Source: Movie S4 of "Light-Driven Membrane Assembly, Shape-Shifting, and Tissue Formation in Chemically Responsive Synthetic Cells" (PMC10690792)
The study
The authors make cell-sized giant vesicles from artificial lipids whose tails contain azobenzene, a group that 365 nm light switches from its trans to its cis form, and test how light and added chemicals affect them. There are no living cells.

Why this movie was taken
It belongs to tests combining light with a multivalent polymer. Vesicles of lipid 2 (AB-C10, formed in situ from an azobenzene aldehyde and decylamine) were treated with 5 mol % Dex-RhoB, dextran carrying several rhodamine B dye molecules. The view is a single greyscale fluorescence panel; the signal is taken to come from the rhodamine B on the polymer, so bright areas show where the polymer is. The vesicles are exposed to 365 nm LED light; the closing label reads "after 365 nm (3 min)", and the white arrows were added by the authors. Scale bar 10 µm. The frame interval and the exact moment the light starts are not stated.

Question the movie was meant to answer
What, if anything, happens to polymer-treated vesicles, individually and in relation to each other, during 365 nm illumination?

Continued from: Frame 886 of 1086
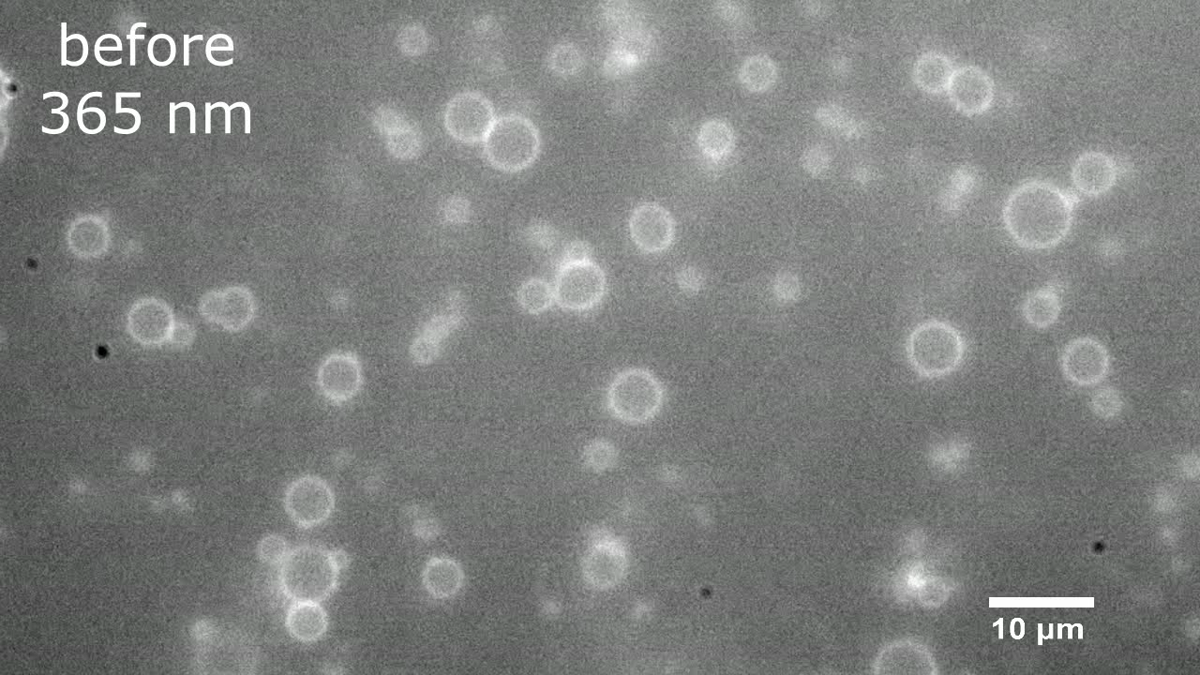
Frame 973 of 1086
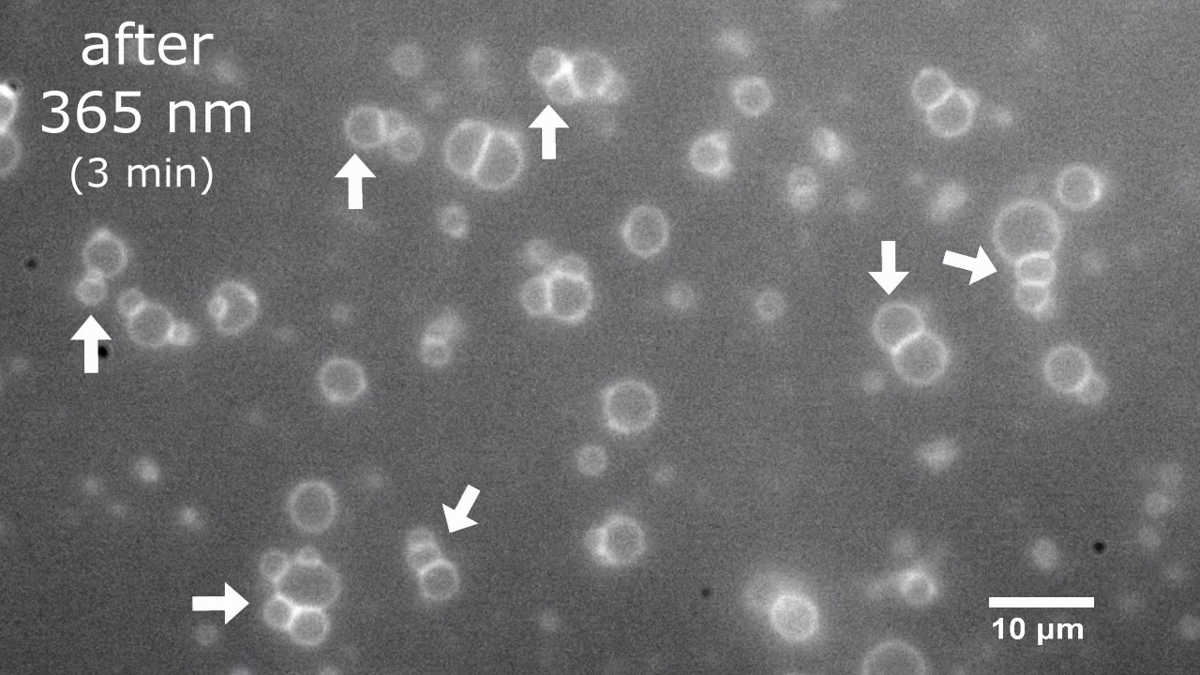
Three minutes of 365 nm light leave this synthetic-cell population more adhesive, yet still made of separate compartments. The interval holds the "before" view and then cuts to "after", so it gives an outcome, not a speed. The author-marked sites 1–7 are all vesicle assemblies divided by bright walls. At 3, the host keeps its size beside its partner; at 4, once-separated vesicles form a chain. Near the right edge, an unmarked vesicle and its small neighbour now press together.

The pair below arrow 2 best suggests mechanism. Flattening a taut sphere needs spare membrane or lost volume, and its volume is about the same, so added area from cis tails is the better explanation than leakage, if the pair is symmetric about its axis. Attraction, perhaps polymer bridging, would spend that area on contact; in other azobenzene vesicles, ultraviolet-made area similarly lets the membrane wrap a droplet it adheres to (PMC11187966).

Three lone vesicles keep their diameters within about 3%, and none becomes rod-shaped. In a companion movie from the same paper, by contrast, azobenzene vesicles elongate within about 10 s of 365 nm light. Polymer, or different starting tension, may restrain that here. Without polymer-free and dark controls under the same conditions, the cause is not proven.

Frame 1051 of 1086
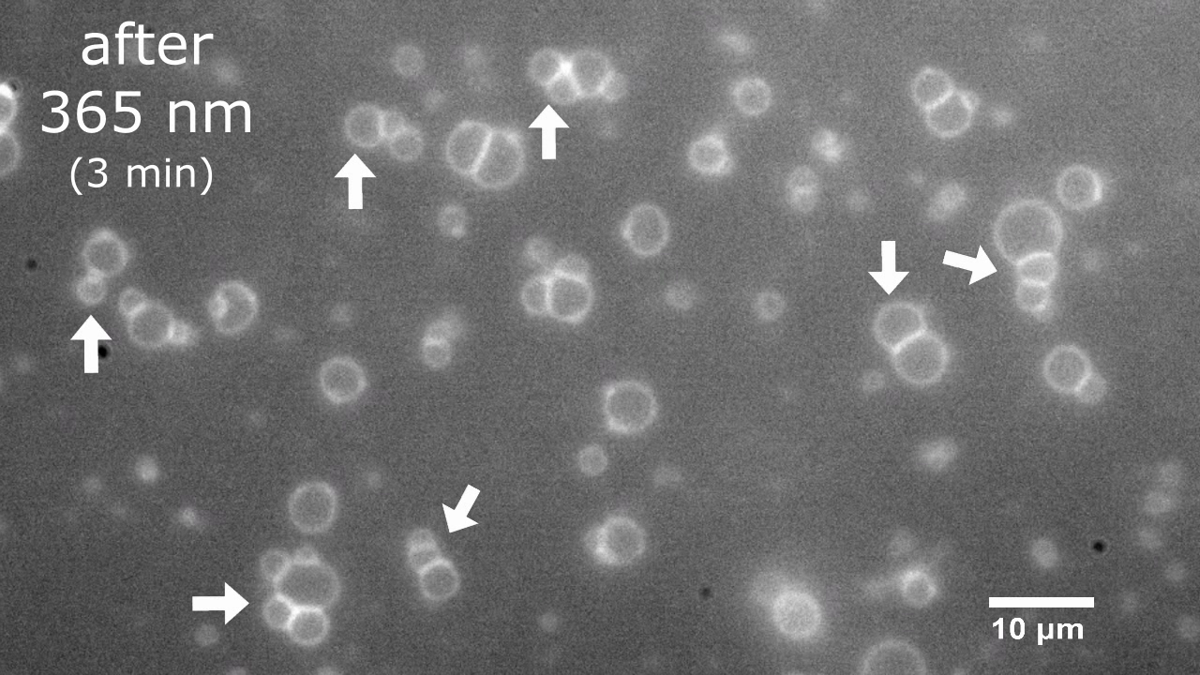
These synthetic cells show no new capture, separation, bursting or fusion, but this stretch cannot test how stable the adhesion is. The closing view holds three nearly identical still images, starting from essentially the state at about 204 s, so little or no new recorded time passes. The slight shifts at 3 and 4 are the small jumps between those stills. The marked assemblies keep their bright dividing walls, so the recorded end state is adhesion of closed vesicles.

The bright vesicle left of the scale bar changes only slightly in rim sharpness between the stills, so whether its filling is trapped polymer or out-of-focus membrane remains open. Overall, the movie supports adhesion between closed compartments better than fusion, although hidden mixing of outer leaflets cannot be excluded.

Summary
These synthetic cells are closed azobenzene-lipid membranes decorated with rhodamine-dextran. UV light probably bends the tails to cis, softening the membrane and adding area, while each multivalent polymer chain could bridge two surfaces. Before illumination, vesicles are round, many stand alone, touching pairs meet at small contacts, and some partners already roll over each other. Under light, a small vesicle joins 1 by about 33 s and a cluster gathers at 2. From about 90 s more partners appear: a lobe at 3 becomes a full docked vesicle by 154 s, a third vesicle fills the gap at 4 from about 117 s, 5 gains a neighbour after about 127 s, and 7 gains one by about 165 s. The pair below arrow 2 zips together: its centres go from 4.7 µm apart to 4.0 by 33 s, 3.8 by 90 s and 2.0 by 122 s, then hold. By 204 s, vesicles form pairs, chains and clusters with broad, bright shared walls. Lone vesicles stay similar in size. I saw no clear bursting or completed fusion.

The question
During 365 nm illumination, polymer-treated vesicles increasingly adhere to one another, and some existing contacts widen and flatten, while the partners remain separate compartments. Individually, they stay closed; three lone ones keep their diameters within about 3%, and none becomes rod-shaped, although the large vesicle at 1 turns oval within its cluster. The movie answers what happens clearly at this resolution: compare frame 91 with 883, with 573 and 694 showing changes under way. The closing "before" and "after" views are held stills that add no further time course. It answers why only partly. Diffusion, settling or focus drift could add some neighbours, and this movie has no dark, polymer-free or non-photoswitching control, so light and polymer bridging are not proven causes. Leaflet mixing and slow leakage would also be invisible here.

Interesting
First, the pair below arrow 2 flattens against a wall about 4.5 µm long, yet its volume, estimated from spherical caps, hardly changes (98 to 107 µm³) while its membrane area rises roughly 10–15% (frames 91, 883). That favours spare area from cis tails over leakage, and lies within the light-driven area gain of up to about 25% in another azobenzene lipid (PMC10625111). I am confident of the flattening, less so of the cause, since the estimate assumes a symmetric pair in focus. Confocal volumes with an encapsulated dye, with and without polymer, then reversing the switch with blue light, would test it.

Second, in a companion movie, azobenzene vesicles elongate within about 10 s of 365 nm light and round up under 470 nm, but lone vesicles here do not. Polymer may stiffen or crosslink the membrane, contacts may absorb the area, or starting tension may differ. I am sure of the difference and unsure of the cause; matched samples with and without polymer would decide.

Third, partners turn without letting go: a bead travels round much of the large upper-right vesicle's rim (frames 151 to 331), and the partner at 3 swings to its host's upper left (frames 694, 883). Linkers may diffuse in fluid membranes or rebind quickly, or whole vesicles may simply rotate. Photobleaching recovery at walls and free rims, plus confocal tracking, could test this.

